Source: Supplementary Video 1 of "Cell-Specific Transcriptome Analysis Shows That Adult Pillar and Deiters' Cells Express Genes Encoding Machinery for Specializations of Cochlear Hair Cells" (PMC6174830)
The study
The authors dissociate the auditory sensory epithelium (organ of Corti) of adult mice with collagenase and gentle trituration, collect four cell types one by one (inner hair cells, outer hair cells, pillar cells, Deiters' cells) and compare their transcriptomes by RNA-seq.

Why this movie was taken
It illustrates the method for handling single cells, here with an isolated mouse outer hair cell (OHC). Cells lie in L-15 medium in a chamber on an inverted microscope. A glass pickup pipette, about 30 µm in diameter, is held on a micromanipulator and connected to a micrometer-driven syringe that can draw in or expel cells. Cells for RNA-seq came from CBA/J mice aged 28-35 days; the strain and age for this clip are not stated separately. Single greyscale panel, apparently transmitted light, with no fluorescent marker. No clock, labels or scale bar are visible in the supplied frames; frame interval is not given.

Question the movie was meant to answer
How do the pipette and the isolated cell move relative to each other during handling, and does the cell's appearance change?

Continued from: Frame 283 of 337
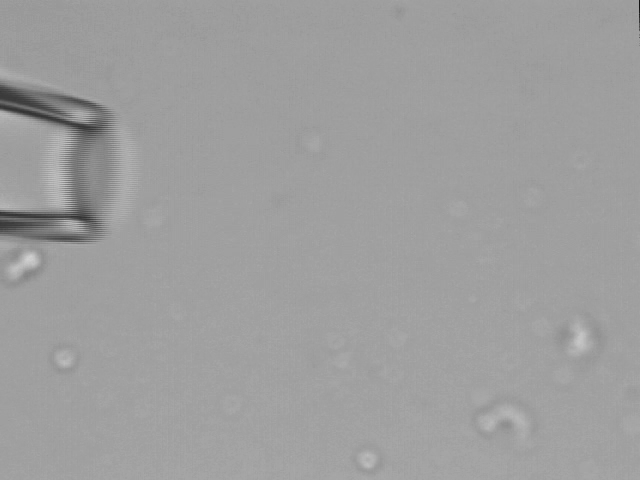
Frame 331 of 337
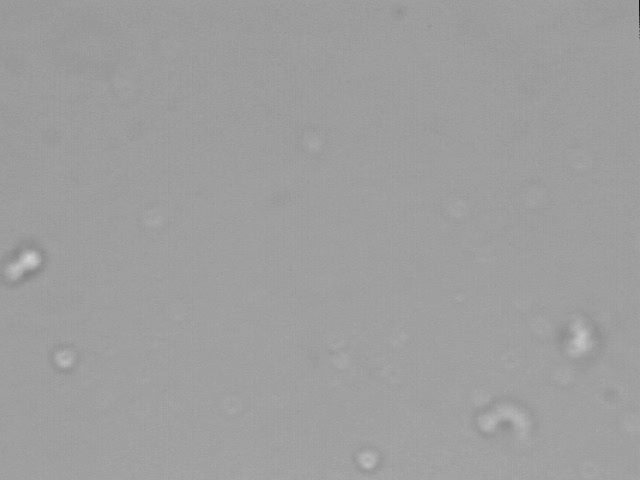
The outer hair cell has most probably left the field inside the pipette, separated from the fragments it lay among. After a probable held image, the pipette is gone, and no cylinder about 20 µm long remains where it lay, along the withdrawal path or elsewhere in view. Expulsion just outside the field, or lifting of the glass out of focus, cannot be excluded.

The paired rounded body and other floor fragments keep their places, so the flow that moved the loose cell, and then the withdrawal, left them behind. That selectivity matters for single-cell RNA, since debris can carry transcripts from neighbouring cells. It is not complete: the specks clinging to the glass probably travelled with the cell, along with some medium.

The cell was still straight-sided, without obvious swelling, when last resolved, consistent with turgor and the cortical lattice surviving aspiration. Its state after withdrawal, any slow leak and its RNA quality remain untested here.

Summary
The outer hair cell is a cylinder stiffened by turgor and a cortical actin-spectrin lattice. In the cochlea, prestin drives its length changes; here, freed from its neighbours, it was carried passively by flow. No clock is shown, so times are frame numbers. The movie is a series of still images, most held for ten frames and some longer, so pauses and speeds are unreliable.

No cell was identifiable at first; a thin rod inside the pipette outline is probably debris stuck to the glass. The cell appeared beyond the mouth at frame 25, with a basal nucleus and flat apical edge. It was farther in at every new image between frames 35 and 135, increasingly apex first. By frame 165 it was entering, nearly aligned with the lumen, and by frame 175 it was inside. It went 45-50 µm deeper at frame 185 (30 µm mouth scale) and about 7 µm more at frame 195. Refocusing at frames 205 and 235 showed it straight, oblique and moving back toward the mouth. The pipette had withdrawn by frame 283 and was gone at frame 331, probably with the cell inside. Expulsion from the mouth was not seen.

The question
The movie answers this partly. The relative movement during capture is clear: the pipette and floor fragments held still while the cell approached, turned and entered apex first (frames 35-175). Gentle suction is the likely driver. Deeper transport (frames 185-204) is less certain because only a blurred patch could be followed. The return toward the mouth (frames 205-235) is supported by position and by the direction of motion combing; gentle expulsion is likely. Later the pipette itself moved (frames 283-331).

The cell's gross appearance did not visibly change: when resolved it stayed about 20-21 µm long (30 µm mouth scale) and straight-sided, without swelling or blebs (frames 25-137, again at 235). Changes in grain and edges followed focus or motion. Leakage, viability, RNA quality and recovery after release were not tested.

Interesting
1. A small dark knob sits on the basal pole (frames 25-144) and is seen again at the trailing end during entry (frame 165), though not in the two images between. It could be a torn nerve ending or Deiters' cell remnant, which would add foreign transcripts. Its persistence is probable, its identity only guessed. Labelling collected cells for neuronal and Deiters' cell markers, and checking those transcripts in cells with and without knobs, would test it.

2. The cell turns apex first without visible bending (frames 45-172). Converging inflow on a stiff cylinder could explain this; drag at the knob may contribute. The rotation is certain, its cause moderately so. Capturing cells from different starting angles, with and without knobs and with tracer beads, would separate these. Osmotic or actin disruption would test the source of stiffness.

3. The length of about 20-21 µm may carry information about place of origin. Outer hair cells lengthen toward the cochlear apex in guinea pig (PMC3492263), and those of a mouse middle turn measure about 23-25 µm (PMC8252425). Confidence is low: scale and viewing angle are uncertain. Calibrated lengths from cells dissected by cochlear turn, matched to their transcriptomes, would test whether length predicts position and expression.

